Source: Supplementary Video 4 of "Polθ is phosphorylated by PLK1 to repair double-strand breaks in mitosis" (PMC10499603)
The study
The authors ask where and when in the cell cycle the repair enzyme Polθ gathers at DNA breaks in human cells, and whether the mitotic kinase PLK1 controls this.

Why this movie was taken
To follow a Polθ mutant in living cells. The cells are human RPE-1 (retinal epithelium) lacking their own Polθ (POLQ−/−) and expressing GFP-tagged Polθ(10A) (green), in which ten PLK1 target sites are changed to alanine. Red is mCherry-PCNA, whose changing pattern is used to tell cell cycle phases. Cells had aphidicolin, which causes replication stress; the methods give 24 h of treatment, removed 3 h before filming. Spinning disk confocal, single merged panel, one frame every 10 min; printed clock 0 to 750 min. The phase is printed at lower right. A red arrow marks the cell to follow; a white arrow marks a feature of interest. Scale bar probably 5 µm (the paper's general default, not stated for this video).

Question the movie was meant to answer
Does the mutant Polθ form foci, in which cell cycle phases, and what do the nuclei look like as the cell progresses through the cycle?

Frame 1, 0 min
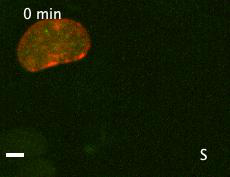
This RPE-1 nucleus is still copying its DNA, probably in mid-to-late S phase. mCherry-PCNA, the sliding clamp that holds polymerases on the template, is concentrated in patches along the nuclear edge with some internal clusters, over a diffuse pool. In other mammalian cells, this peripheral pattern marks replication of late, heterochromatin-rich DNA, which agrees with the printed S label.

Aphidicolin inhibits the replicative polymerases, so forks slow or stall. Although the drug has been washed out, some regions may stay unreplicated or broken and be carried into mitosis. Polθ can join broken ends by annealing short microhomologies, an error-prone route useful when homologous recombination is unavailable, as in mitosis. PLK1 activity rises through G2 and peaks in mitosis, making it a candidate switch for Polθ. Because the cell's own Polθ is absent, GFP-Polθ(10A) reports how the protein behaves without ten of its PLK1 target sites.

For now, the mutant enters the nucleus and spreads through it with slight graininess. One tiny brighter spot near the upper edge could be a small focus, but a single frame cannot separate it from noise. The test is whether clear foci form as this cell passes through G2 and mitosis.

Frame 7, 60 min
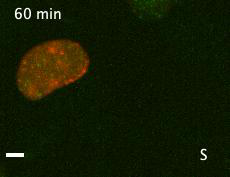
The cell is still replicating, and its late-replicating domains may be starting to finish. PCNA stays loaded along the nuclear rim, most strongly on the flatter side, from 0 to 50 min, so forks there probably remain active for most of the hour. By 60 min the rim is weaker and broken up, with a few internal patches standing out. Clamps are unloaded as domains complete synthesis, and in other cells the last S-phase pattern is a few large internal patches, so this fits progress toward the end of S. However, the drop appears in only one frame, and a shift in focal plane could also cause it.

The tiny Polθ(10A) spot near the upper edge recurs in the same place at 10 and 20 min, so it was probably a real, small focus rather than noise. It cannot be followed from 30 min on; the protein may have dispersed or the site left the focal plane. Otherwise the mutant remains diffuse and finely grainy, without lasting bright foci.

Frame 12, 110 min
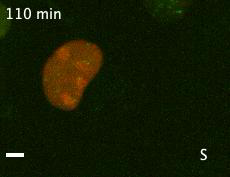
The cell is moving into the last stretch of S phase: replication at the nuclear rim finishes while a few internal domains stay active. The remaining rim PCNA fades at 70 min and is essentially gone by 80 min, whereas three or four broad patches keep their relative positions through 110 min as the nucleus turns and indents. This sustained loss supports the earlier reading of rim completion, although slight defocus may soften the patches. Clamps are probably being unloaded from finished peripheral heterochromatin and retained at the slowest regions, perhaps satellite or perinucleolar DNA, where forks slowed by aphidicolin could also linger.

Polθ(10A) remains mostly diffuse, but a small spot beside the PCNA patch at the indented edge is faint at 70 min and recurs in every frame from 80 to 110 min. It may be weak recruitment near late-replicating DNA; the movie cannot show whether a break lies there. A neighbouring cell shows brighter puncta from 90 min, but its phase cannot be read.

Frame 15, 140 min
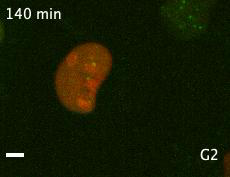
The cell has passed from S into G2, according to the printed label, which changes at 130 min, yet PCNA stays enriched in the same four broad patches. They remain smooth and a few micrometres wide through 140 min, while the rest of the nucleus is diffuse. If replication is over, clamps at active forks cannot easily explain them. My earlier reading of these patches as the slowest-replicating domains is therefore less secure: they may be PCNA in or around nucleoli, although limited late synthesis after aphidicolin remains possible.

Polθ(10A) keeps a small focus on the margin of one internal patch. It is visible from 110 min, dims at 130 min and is a clear round spot at 140 min, when a second reappears beside the indented-edge patch. The mutant can thus probably gather weakly at a few sites in early G2, perhaps at replication damage, though no break marker confirms this. PLK1 activity is normally still low here, so the mitotic test lies ahead.

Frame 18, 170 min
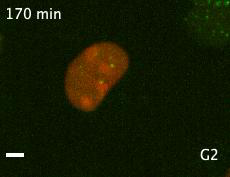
In G2 the cell now holds Polθ(10A) at a few lasting sites. The two foci beside the internal PCNA patches stay on the same patch margins from 140 to 170 min, and both are distinct at 170 min. A third, fainter spot appears next to another patch from 150 min. Foci that persist for at least 30 min strengthen the case for real, stable recruitment, probably at DNA left damaged or under-replicated by aphidicolin, though small protein clusters unrelated to breaks remain possible. Because the ten PLK1 sites are mutated, phosphorylation there is evidently not needed for these G2 foci.

All four PCNA patches also persist. A small area poor in PCNA lies between two of them; if this is a nucleolus, those patches may be perinucleolar chromatin rather than nucleoli, as I suggested earlier. The nucleus remains smooth-edged, its indentation relaxing, with no visible chromatin condensation.

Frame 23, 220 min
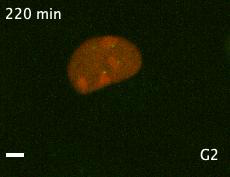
The cell stays in G2 and keeps only one steady Polθ(10A) focus, while its other sites are weaker and less constant. The focus near the indented-edge PCNA patch can be followed from 170 to 220 min, extending its life to well over an hour. The focus beside the central patch loses its compact shape after 170 min and is at most faint at 220 min, while the spot by the upper patch comes and goes. Recruitment at those sites may be turning over, although small shifts in focal depth could also dim them.

The steady focus sits between its PCNA patch and the PCNA-poor area, and is briefly more separate from the patch at 190 min. If that area is a nucleolus, the damaged site may lie in nucleolus-associated DNA, where replication often finishes late.

The PCNA patches persist 90 min after the label changed to G2, so active replication is an increasingly unlikely explanation. The nucleus turns but stays smooth and uncondensed, with no sign of mitotic entry.

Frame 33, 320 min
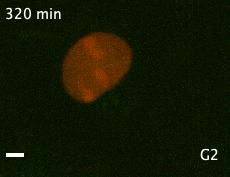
In late G2, the cell loses its visible Polθ(10A) foci. The steady focus near the indented-edge PCNA patch is strongest at 250 min, dims at 260 min and is gone by 270 min, about three hours after that site first brightened. As it dims, two foci become clear beside the central patch at 260 min; one of them, with another near the nuclear edge, lasts until 270 min. From 280 to 320 min, the mutant is diffuse, with no convincing focus. All sites therefore empty within about 20 minutes. Repair or release could explain this, but so could a change of focal plane: the nucleus's cross-section grows by about 13% from 250 to 280 min, and the nucleus turns and rounds until the upper and central PCNA patches lie almost end to end, as if it were also rolling. The nuclear edge stays equally sharp, so gross defocus is unlikely, but the loss cannot yet be read as completed repair.

The PCNA patches persist 190 min into labelled G2, further favouring a nuclear compartment over replication forks. The smooth, intact nucleus shows no condensation, so the cell has not visibly entered mitosis, when PLK1 control should matter most.

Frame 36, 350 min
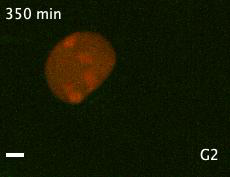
The cell remains in G2, and its Polθ(10A) is still mostly diffuse even though the nuclear interior is now better resolved. The PCNA patches sharpen from 340 min, and the two upper ones, nearly end to end at 320 min, are clearly separate by 350 min, so the nucleus has probably rolled or shifted back through the focal plane. The patch along the flattened edge is distinct again, yet its long-lived Polθ(10A) focus has not returned. That makes release of the mutant from this site somewhat more likely than simple defocus, although the focus could still lie above or below the plane. Faint specks near the lowest patches at 340 and 350 min are too close to the noise to call new recruitment.

Those lowest patches and the flattened-edge patch border a PCNA-poor area, which fits chromatin around a nucleolus but does not prove it. The patches have lasted 220 min into labelled G2, and the intact, uncondensed nucleus shows no mitotic entry.

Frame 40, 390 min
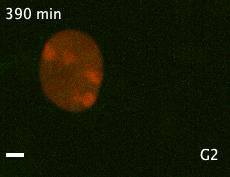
The cell stays in G2, and the Polθ(10A) sites seen earlier show no sign of re-forming. The mutant remains diffuse from 350 to 390 min, with only specks that do not recur in the same place. All four main PCNA patches stay recognisable and stand out more from the nucleoplasm, including the one that carried the long-lived focus. Its continued absence there further favours release of the mutant over defocus, though release need not mean that repair was completed.

The nucleus rotates by roughly 40 degrees in 40 minutes and lengthens into a larger, smoother oval, while the patches keep their order around it. They therefore behave as parts of a connected nuclear architecture turning together, probably driven by cytoskeletal forces on the envelope. The weaker inner part of the lowest patch fades, perhaps by tilting out of focus.

By 390 min the cell has spent 260 min in labelled G2. Untreated human lines including RPE-1 average 3.4–4.0 h in G2 with wide cell-to-cell variation (PMC6423720), so a damage checkpoint delay is possible but unproven. No condensation is visible.

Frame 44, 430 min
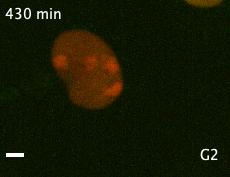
The cell remains in G2 and shows no renewed Polθ(10A) recruitment: from 390 to 430 min the mutant forms no focus that recurs at the same site, including the margins of the patches that carried foci earlier, and is only broadly denser over the PCNA patches. It is now nearly three hours since the long-lived focus was last seen, and the patch it bordered has stayed in view. This fits lasting release, but one optical plane cannot exclude foci elsewhere in the nucleus.

The nucleus keeps turning in the same direction, carrying all four PCNA patches in order, and becomes bean-shaped as its side caves in just below one patch from 410 min. Cytoskeletal forces, perhaps dynein pulling on the envelope or pressure near the centrosome, probably drive both changes. The lowest patch regains its inner part from 400 min and becomes a band, supporting tilt rather than PCNA loss as the reason it faded.

After 300 min of labelled G2, the envelope outline is intact and no condensation is visible.

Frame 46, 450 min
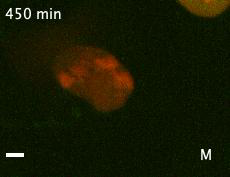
The cell is entering mitosis, and its nuclear envelope has probably just begun to open. At 440 min the nucleus is more angular and deeply indented but still sharply bounded. By 450 min, when the label changes to M, the edge away from the indentation blurs and a faint haze of nuclear protein extends into the cytoplasm there, while the nucleoplasm dims. In other cells, dynein pulling near the centrosomes dents the envelope in prophase and tears it elsewhere; the shape fits, and the earlier indentation may have begun this process. Cell rounding could also blur that edge, so the next frame must confirm it.

The PCNA patches persist as the diffuse pool falls, becoming broader and more irregular. They therefore probably hold PCNA more tightly than the nucleoplasm does, perhaps on condensing chromatin, although chromosomes are not labelled.

Polθ(10A) shows no foci. PLK1 activity is normally high by now, but this first mitotic frame is too early to judge whether the mutant fails to gather.

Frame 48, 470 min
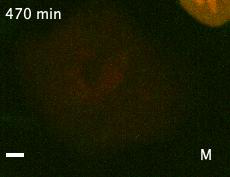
The cell completes nuclear envelope breakdown between 460 and 470 min, releasing its nuclear proteins into the whole cytoplasm. At 460 min the nucleus is smaller, rounder and dimmer but still has a boundary, and faint nuclear protein lies beside it and across the cytoplasm. By 470 min that boundary is gone and PCNA and Polθ(10A) fill a broad, roughly round cell body. The 450 min haze was thus probably early leakage, with partial retention until the envelope collapsed.

The PCNA patches blur at 460 min and almost vanish by 470 min, so most of this PCNA needed the intact nuclear architecture to stay concentrated. A weak, incomplete ring of PCNA remains around a dark centre. It may mark chromosomes arranged around the forming spindle, as in other prometaphase cells, but neither is labelled.

Polθ(10A) forms no visible foci on this ring, although dilution has lowered the background that could hide them. This fits a need for PLK1 sites in mitotic recruitment, but dim or out-of-plane foci could be missed.

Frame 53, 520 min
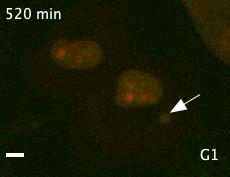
The cell divides and reaches G1, but one daughter keeps a piece of its genome outside the main nucleus, as a probable micronucleus. PCNA forms a bar at 480 and 490 min, fitting a metaphase plate and supporting the 470 min ring as chromosomes. By 500 min two masses lie in separate cell bodies, so the chromosomes parted within 10 minutes. A small PCNA patch lies about 11 µm off the plate at 480 and 490 min, on the side where the arrowed daughter forms, and a small body sits beside that daughter's mass at 500 min. An unaligned chromosome or fragment is therefore the probable source of the micronucleus arrowed at 510 and 520 min.

Polθ(10A) does not mark the plate, but by 500 min it is spread over both masses at nearly four times its cytoplasmic level. This even gathering fits protein import into resealing envelopes, or general chromatin binding, rather than recruitment to breaks. PCNA patches return by 520 min in G1, further arguing against replication forks.

Polθ(10A) shows no mitotic foci, whereas wild-type Polθ dots the chromosomes in the companion movie, fitting dependence on PLK1 sites. Unrepaired or under-replicated DNA could have produced the micronucleus, but one cell cannot show that the mutation caused it.

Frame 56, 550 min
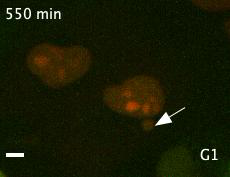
Both daughters are rebuilding interphase nuclei in early G1, and the lower one still carries its micronucleus. The main nuclei expand in every frame and become lobed or indented by 550 min. Chromatin decondensation, protein import and flattening as the cells respread probably drive this growth, while an envelope still settling around chromatin could explain the lobes.

The PCNA patches enlarge, most clearly in the lower daughter, where one becomes bright and rounded. Their return and growth after mitosis resemble nucleoli reassembling in other cells. This makes my perinucleolar-chromatin reading less likely, though no nucleolar marker settles it.

The micronucleus retains both PCNA and Polθ(10A) for the full 30 min, so its envelope is probably still sealed and importing. By 550 min it lies close against the main nucleus without visibly merging. A second, fainter body holding both proteins lies about 5 µm from the same nucleus at 530 and 540 min and is not seen at 550 min, so more than one fragment may have been left out. Polθ(10A) becomes denser over the bright PCNA patch but forms no lasting point-like focus in either nucleus or the micronucleus, so if broken DNA was carried through mitosis, the mutant is not visibly gathering on it here.

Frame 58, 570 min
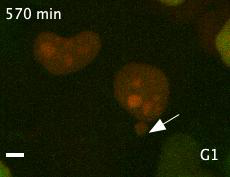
The two G1 daughters are still reshaping their nuclei, but in different ways. The arrowed daughter loses its side lobe by 560 min and becomes a smooth oval, tapering slightly toward the micronucleus by 570 min. Continued envelope expansion and cell respreading could smooth it. Its sister deepens into a heart shape, perhaps because cytoskeletal forces or a centrosome press on one side.

The arrowed nucleus also turns modestly, with its PCNA patches keeping their arrangement, and the micronucleus shifts around in the same direction. The two may therefore be mechanically coupled, by a thin chromatin link or the surrounding cytoskeleton, although neither is visible and they have not merged.

The micronucleus keeps its PCNA, so its envelope probably remains sealed. Polθ(10A) is faint and mostly diffuse, but it is denser over the arrowed nucleus's largest PCNA patch, roughly one and a half to two times the surrounding nucleoplasm. This is as broad as the patch itself, so it looks like shared retention in a compartment rather than a repair focus. No point-like focus appears in any of the three compartments. The Polθ(10A) signal declines relative to PCNA, but bleaching or protein turnover could explain that.

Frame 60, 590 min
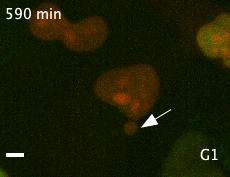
The G1 daughters are deforming their nuclei as they move, probably because the respreading cells pull and squeeze nuclei that are still soft. The sister nucleus deepens its cleft at 580 min and by 590 min is two lobes joined by a waist. The arrowed nucleus becomes a rounded triangle, one corner pointing toward the micronucleus, so its smooth oval at 570 min was a passing shape, not the end of remodelling. A lobed nucleus could also follow from imperfect chromosome segregation, but no bridge between the sisters is visible.

The micronucleus travels about 3 µm alongside its main nucleus, yet is rounder and more clearly separate by 590 min. This fits shared cytoplasmic movement or a thin tether, and argues against imminent fusion. It keeps its PCNA, so its envelope is probably still intact.

Polθ(10A) stays faint, without foci in either nucleus or the micronucleus. The main PCNA patches keep their order while one stretches, consistent with bodies carried within a deforming nucleus.

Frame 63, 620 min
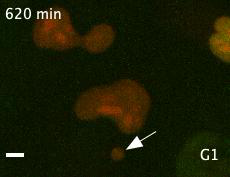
The two G1 daughters keep deforming their nuclei, the sister most severely: its waist thins at each step until a narrow strand joins two rounded lobes at 620 min, with the obvious PCNA patches in the larger one. Actomyosin or microtubule forces on a soft lamina could pinch it this way, or a chromatin link left by faulty segregation could join the lobes. A neighbouring nucleus outside this division is also deeply clefted by 620 min, so lobing is not unique to these daughters.

The arrowed nucleus caves in on one side and becomes kidney-shaped, and its brightest PCNA patch stretches into a bar along the hollow, so the strain appears to reach its interior.

The micronucleus stays close until 610 min, then moves to nearly 4 µm away. This weakens the tether idea, although a very thin link could stretch. It still retains PCNA and Polθ(10A), so its envelope is probably intact. Polθ(10A) forms no visible foci in any compartment.

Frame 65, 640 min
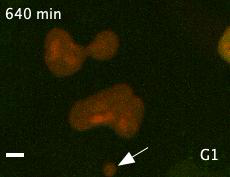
The G1 daughters hold their deformed nuclei in shape rather than resolving them, and the micronucleus moves farther from its main nucleus. The sister's two lobes stay joined by the narrow strand through 640 min and come slightly closer together as the nucleus moves toward the other daughter. The pinching seen up to 620 min has therefore stalled without severing the lobes, which would fit either a confined, stretched envelope or chromatin spanning the waist.

The arrowed nucleus partly relaxes its hollow but pushes out a blunt knob on the opposite side by 640 min, probably as cytoskeletal forces redistribute. Its PCNA bar still follows the hollow.

The gap to the micronucleus widens from about 4 to 7–8 µm in 20 minutes, further weakening the tether idea. The micronucleus probably moves independently through the cytoplasm, perhaps carried by motors or cell spreading. It still holds PCNA and faint Polθ(10A), so gross envelope rupture is unlikely. No Polθ(10A) foci appear in any compartment.

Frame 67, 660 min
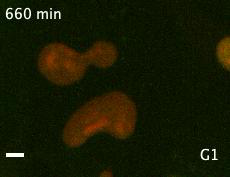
The daughters are now relaxing part of their nuclear deformation, so the pinching of the sister nucleus was at least partly reversible. Its narrow strand barely changes at 650 min but is a thicker neck of about 4 µm by 660 min, while the larger lobe rounds up. My 640 min reading of a held shape was therefore premature. Reopening fits an elastic envelope recovering as actomyosin or microtubule pressure eases, and makes a taut chromatin link less necessary as an explanation, though the lobes have not merged.

The arrowed nucleus draws in its knob by 650 min and bends into a smoother, deeper kidney shape. Its PCNA bar tilts with the hollow, so this body still turns and strains with the surrounding nucleus.

The micronucleus stays roughly 7–8.5 µm away as the main nucleus moves in its direction, so their rapid separation has slowed. Its visible part retains PCNA, but it is leaving the field. Polθ(10A) remains without convincing foci in both daughters.

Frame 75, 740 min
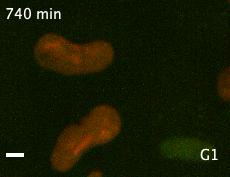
The sister daughter recovers a single, continuous nucleus, showing that its severe pinching did not divide it. Its neck widens by 690 min, and by 730 to 740 min the former lobes form one broad bean with a shallow dent. This makes trapped chromatin at the waist a still weaker explanation. Easing cytoskeletal pressure and elastic recovery of the lamina are more likely.

The arrowed nucleus remains under strain: it straightens its hollow while a notch forms on the opposite side at 700 min, leaving two broad lobes around a shallow waist by 740 min. Its PCNA bar persists through that waist, and no replication pattern appears, in keeping with the G1 label.

The micronucleus is fully in view from 670 to 710 min, compact and still holding PCNA, so its envelope has probably stayed intact for over three hours. It remains separate, several micrometres away. Polθ(10A) forms no convincing foci in either daughter or the visible micronucleus.

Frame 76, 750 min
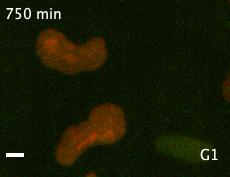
The two G1 daughters are still bending their nuclei at the end of the movie. In ten minutes the sister nucleus shortens by about 2 µm and its dent deepens from about 2 to 3 µm, on the side facing away from the other daughter. It is about as indented as at 660 to 680 min but stays broad, nowhere near the strand of 620 min. Its recovery from pinching therefore holds while its shape keeps fluctuating, which fits repeated cytoskeletal pushing on a soft lamina better than a one-way repair of shape. The arrowed nucleus keeps its two lobes and shallow waist, with the PCNA bar still along the hollow. A PCNA-containing body at the field edge is probably the micronucleus, but is too cut off to judge its envelope.

Polθ(10A) forms no foci in either daughter. Across the movie, the mutant formed a few weak foci in S and G2 but none visible in mitosis or G1, while one daughter inherited a micronucleus. Wild-type Polθ in the companion movie forms clear foci in mitosis and early G1, so this fits PLK1 sites being needed for mitotic recruitment, as other work also describes (PMC12426944). One cell of each cannot prove it or show that the mutation caused the micronucleus.

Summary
Replication stress can leave under-replicated or broken DNA that persists into mitosis, where Polθ can join ends and PLK1 is normally active. This POLQ−/− cell carries only Polθ lacking ten PLK1 target sites. It began in S phase, and PCNA left the nuclear rim by 80 min as peripheral replication probably finished. During labelled G2 (130–440 min), Polθ(10A) held a few weak foci beside PCNA patches. The steadiest lasted until 260 min, and no convincing focus remained from 280 min. The nucleus then turned and indented until its envelope probably began opening at 450 min; breakdown was complete by 470 min. PCNA formed a plate-like bar at 480–490 min, with a small patch about 11 µm off it, and two separate masses by 500 min. The off-plate patch probably became the arrowed micronucleus. Polθ(10A) spread evenly over both masses by 500 min, and both G1 nuclei, which deformed repeatedly until 750 min, held it together with PCNA. The micronucleus kept its PCNA through at least 710 min and probably stayed sealed.

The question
Polθ(10A) does form a few weak foci: a small one in S phase (0–20 min), another from 70–80 min, and clear ones in G2 (140–270 min). No point-like foci are visible in mitosis (450–500 min), and none last in G1 (520–750 min), where the mutant is only broadly denser over PCNA patches. In the companion movie of POLQ−/− cells with wild-type Polθ, foci dot the mitotic chromosomes despite the same dilution at envelope breakdown, and bright bodies persist in both G1 daughters. The contrast fits PLK1 sites being needed for mitotic recruitment; other work describes PLK1-driven binding of Polθ to TOPBP1 (PMC12426944). The interphase nucleus is largely smooth and both G1 nuclei become lobed, but G1 nuclei in the wild-type Polθ movies are lobed too, so this is not specific to the mutant. One daughter has a probable micronucleus (510–750 min), with a second faint body at 530–540 min. One plane can miss foci, no break marker shows damage, and one cell of each kind cannot establish cause.

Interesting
First, PCNA patches persist through more than five hours of labelled G2, nearly vanish at envelope breakdown and return in G1, whereas PCNA is usually uniform in G1 and G2 (PMC5464964). They also appear in the companion cell with wild-type Polθ, so they are not due to the mutation. They could be nucleoli or perinucleolar compartments holding PCNA. I am fairly confident that they are not mainly replication forks, but unsure of their identity. EdU labelling with fibrillarin or nucleolin would test this.

Second, the Polθ(10A) foci disappear between 260 and 280 min, nearly three hours before mitosis. The mutant may be released after repair or replaced by another pathway; my confidence is low to moderate because the nuclear cross-section grows by about 13% at the same time, so a change of plane also fits. Full z-stacks with RPA, RAD51 and γH2AX, beside wild-type Polθ, would distinguish these.

Third, the sister nucleus pinches to a strand 2–3 µm wide at 620 min, reopens by 740 min and dents again, more mildly, by 750 min. I am confident that the deformation is reversible, but its cause is a guess: cytoskeletal force on a soft lamina. Actomyosin or microtubule inhibition, lamin imaging, and unstressed controls would test it.

